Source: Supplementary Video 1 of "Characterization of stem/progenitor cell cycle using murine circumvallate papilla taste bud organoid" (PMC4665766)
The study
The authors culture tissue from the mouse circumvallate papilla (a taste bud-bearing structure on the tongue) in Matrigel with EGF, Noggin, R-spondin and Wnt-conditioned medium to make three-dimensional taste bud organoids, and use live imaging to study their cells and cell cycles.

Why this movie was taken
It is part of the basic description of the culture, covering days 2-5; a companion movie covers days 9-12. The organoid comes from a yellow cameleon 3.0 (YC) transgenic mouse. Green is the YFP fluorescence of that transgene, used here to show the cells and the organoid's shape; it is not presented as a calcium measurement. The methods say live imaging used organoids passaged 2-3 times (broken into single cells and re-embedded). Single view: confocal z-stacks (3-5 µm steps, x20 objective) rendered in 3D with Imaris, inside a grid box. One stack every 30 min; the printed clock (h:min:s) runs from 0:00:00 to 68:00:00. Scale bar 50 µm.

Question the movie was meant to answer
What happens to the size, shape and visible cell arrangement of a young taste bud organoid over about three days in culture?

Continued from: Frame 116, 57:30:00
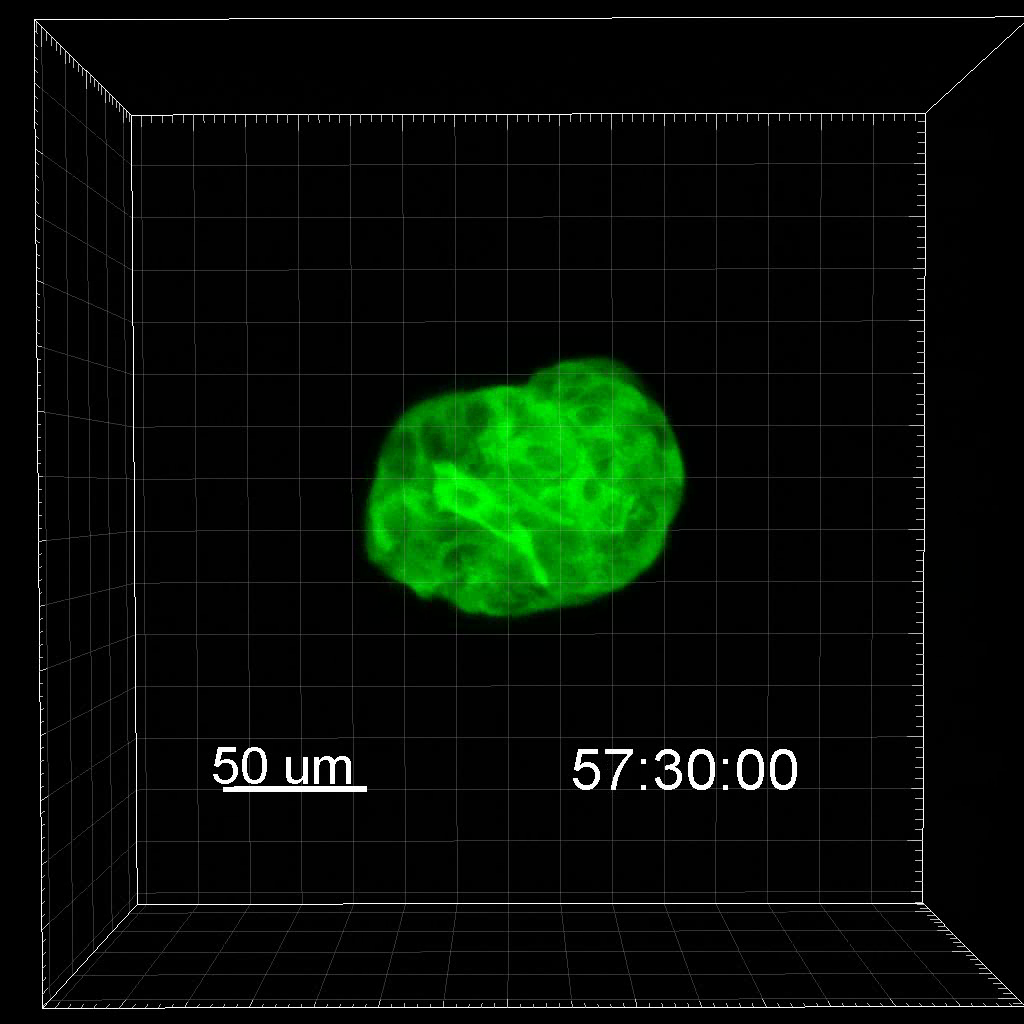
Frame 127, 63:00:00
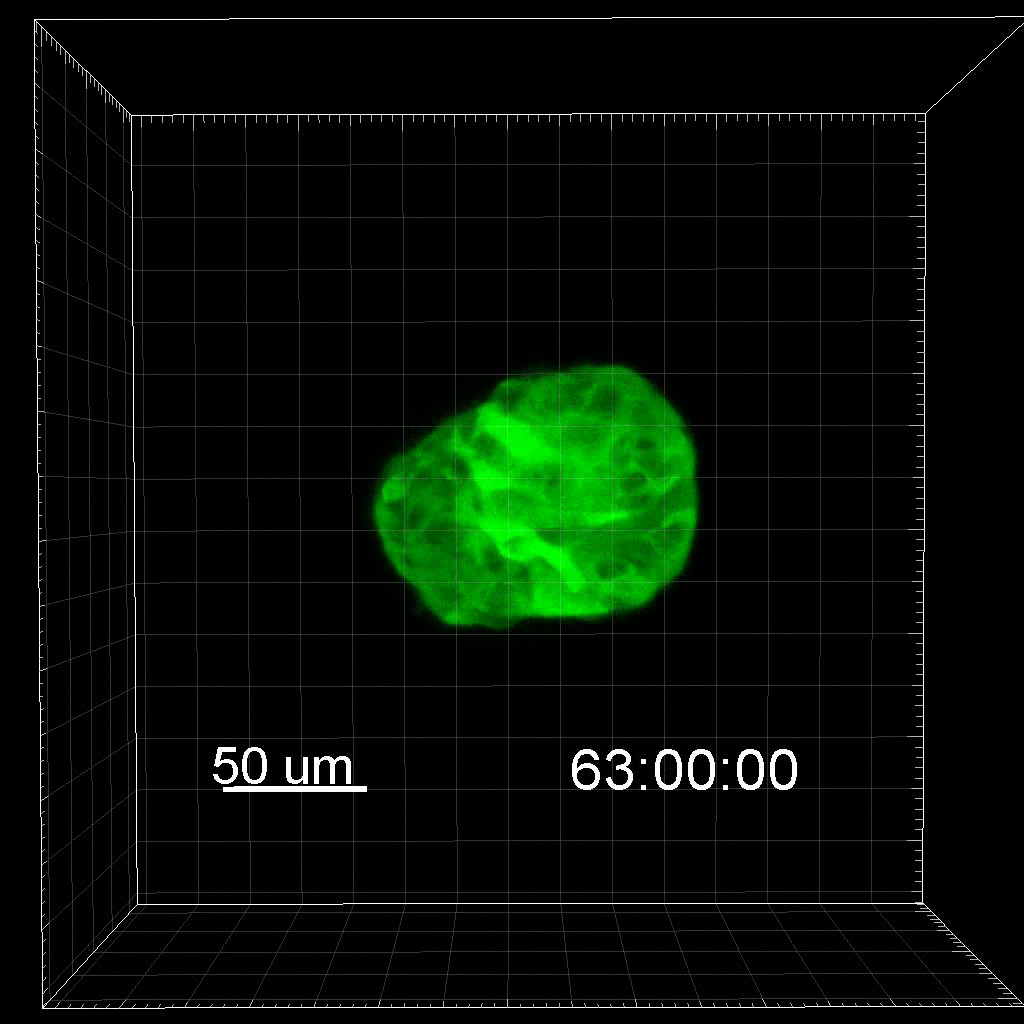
The organoid's outline grows little: it is about 119 by 91 µm, with only about 5% more projected area than at 57:30 after a small dip near 60:30. Division may still continue with cells packing more tightly or adding to the unseen depth, but no division can be followed.

The cluster as a whole has almost stopped turning, so its changing lobes now reflect local cell movement and adhesion. The lobe seen at 57:30 blends into the cluster by about 60:00, a notch at 61:00 closes by 62:00, and a dimmer flank stands out at 61:00-62:00, then partly smooths.

With the cluster nearly still, a tapered YFP-rich structure can be followed near the same place and angle, about 55 µm long at 60:00 and about 45 µm at 63:00. Its persistence argues against a brief chance overlap. It is not clearly one cell, however: its broad end splits into two or three prongs at 58:30-59:00, and its tail looks almost separate at 61:30, so several squeezed neighbours may share it.

Brighter cells meet dimmer ones along a sharper border from 59:00. This may reflect differing transgene levels or tissue thickness; it does not establish different cell types. No central lumen is evident.

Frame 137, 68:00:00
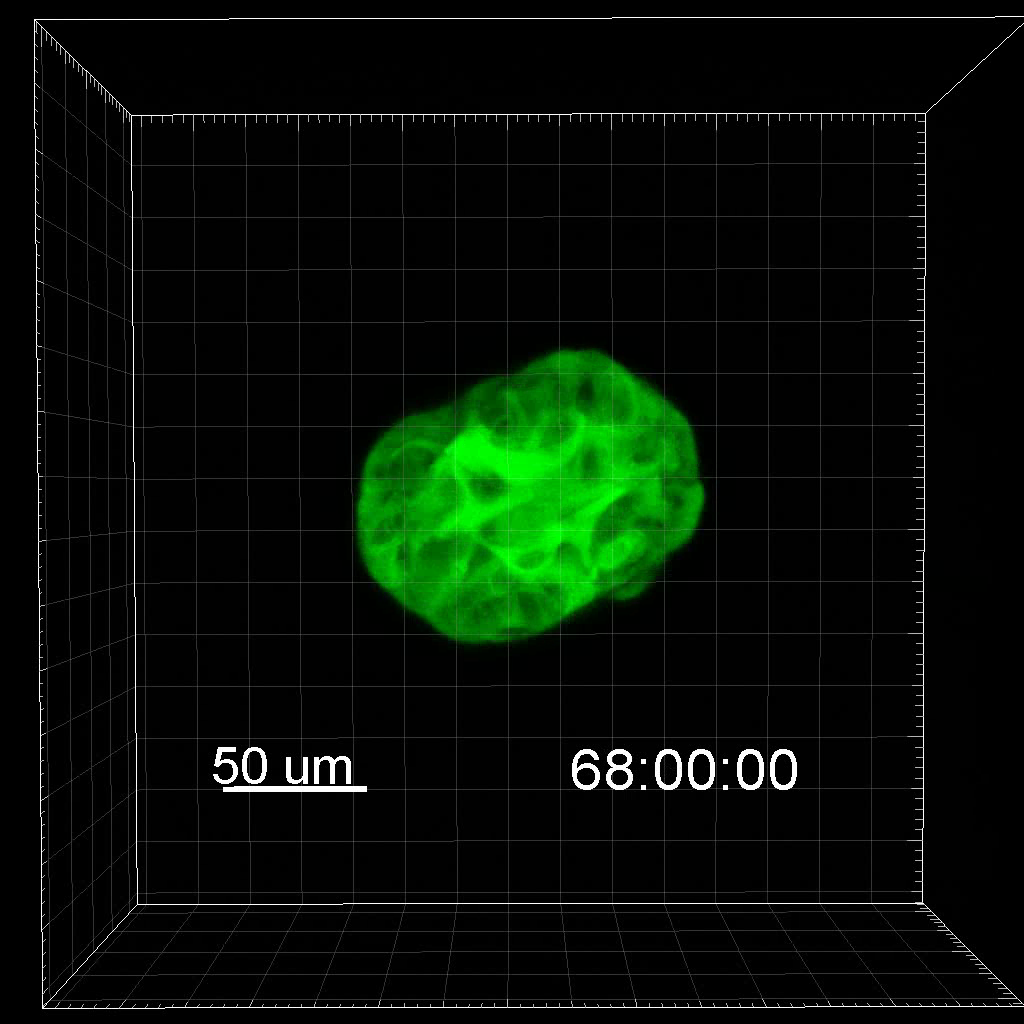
The organoid enlarges again, so the near-plateau at 63:00 was a pause. It now spans about 127 by 94 µm, with roughly 12% more projected area. Most of this comes in steps, one by 64:00 and another between 66:30 and 68:00, so reshaping probably adds to proliferation. About 30 or more probable nuclei are now visible.

The tapered structure breaks up: its tail shortens by 64:30 and is gone by 65:30, while the YFP-rich part around a dark core stays near the same place to 67:00. One cell may have retracted a process, or a neighbour may have moved away. A second bright cell with a dark core stays close by throughout, and another thin YFP-rich strand crosses the interior from 63:30, so elongated profiles are not confined to one place. The whole pattern turns by only about 20° in 5 h, far more slowly than earlier.

By 68:00 dimmer cells with probable nuclei border much of a brighter interior. Tissue thickness could cause this, so layering is unproven. A small bulge also appears on the rim. No central lumen is evident.

Over 68 h, assuming similar unseen depth, volume rose roughly twentyfold. If cell size held steady, that is about four doublings.

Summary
The circumvallate organoid is an epithelial cluster whose progenitors are kept dividing by EGF, Wnt and R-spondin, with Noggin blocking BMP signals. Matrigel surrounds it, while cell adhesion and cortical tension probably keep it compact. Its YFP reports cell presence and shape.

At 0:00 the cluster was nearly round and about 40 µm across. It grew to about 60 by 48 µm at 17:00, 90 by 75 µm at 42:30, 117 by 88 µm at 57:30 and 127 by 94 µm at 68:00. Visible probable nuclei rose from about eight to ten at 8:30 to 20 or more by 51:00, so proliferation probably drove growth, although no single division could be followed.

The whole cluster also turned. From about 15:00 to 30:00, and again from 42:30 to 51:00, rim cells and inner texture moved round together at roughly 15-30° per hour; turning was slower between these spells, drifted back after 51:00 and almost stopped by 57:30. Lobes were carried round or merged back, as at 17:00-18:30 and 34:00-35:30. YFP rose from 17:00, after a sudden uniform fall at 16:00 that was probably an imaging change. A tapered YFP-rich structure persisted from about 57:00 to 64:30, then lost its tail. No central lumen became evident.

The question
The young organoid enlarges about threefold in length and sevenfold in projected area over 68 h. It starts nearly round, then alternates between lobed, elongated and rounder shapes, ending as a broad, slightly irregular oval. It remains a cohesive, apparently solid cluster, with more probable nuclei and more varied cell shapes and YFP levels by 57:30 and 68:00.

The movie answers size and outer shape clearly, as 0:00, 42:30 and 68:00 show, and it shows coordinated turning between about 15:00 and 51:00. It answers cell arrangement only partly: projection overlaps cells, there is no nuclear or membrane marker, and a small lumen, layering or turning about other axes cannot be settled. It follows one organoid, so its typicality is unknown.

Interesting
First, the cluster rotates for many hours, then slows and almost stops as it passes about 100 µm. Coherent rotation is known in developing mammary acini (PMC4686989). I am confident of the coordinated motion, but not of its motor, or whether the cluster turns rigidly or its cells stream. It may not be general: in the study's H2B-EGFP movie, bright nuclei stay near the same place for about 16 h. Nuclear tracking in 3D at 5-10 min intervals, with beads in the Matrigel and with or without integrin or myosin inhibition, would separate these.

Second, a tapered YFP-rich structure lasts about seven hours, from 57:00. It might be a cell elongating toward a taste-cell shape, or several squeezed between neighbours; its forked end at 58:30-59:00 favours several. Confidence that it is one cell is low. Mosaic membrane labelling, followed by staining for K8 and taste-cell markers, would test it.

Third, dimmer cells border much of a brighter interior at 68:00. This could mean an outer progenitor layer, unequal transgene expression or merely greater central thickness. An outer layer is plausible: in the study's day 3-6 FUCCI2 movie, nuclei in S/G2/M tend to lie nearer the rim than G1 nuclei, and in lingual epithelial organoids K5, K14 and Ki67 mark the periphery (PMC4783902). Confidence in layering here is still low. Optical sections with a second uniform reporter, plus K5, K8 and Ki67 staining, would test it.

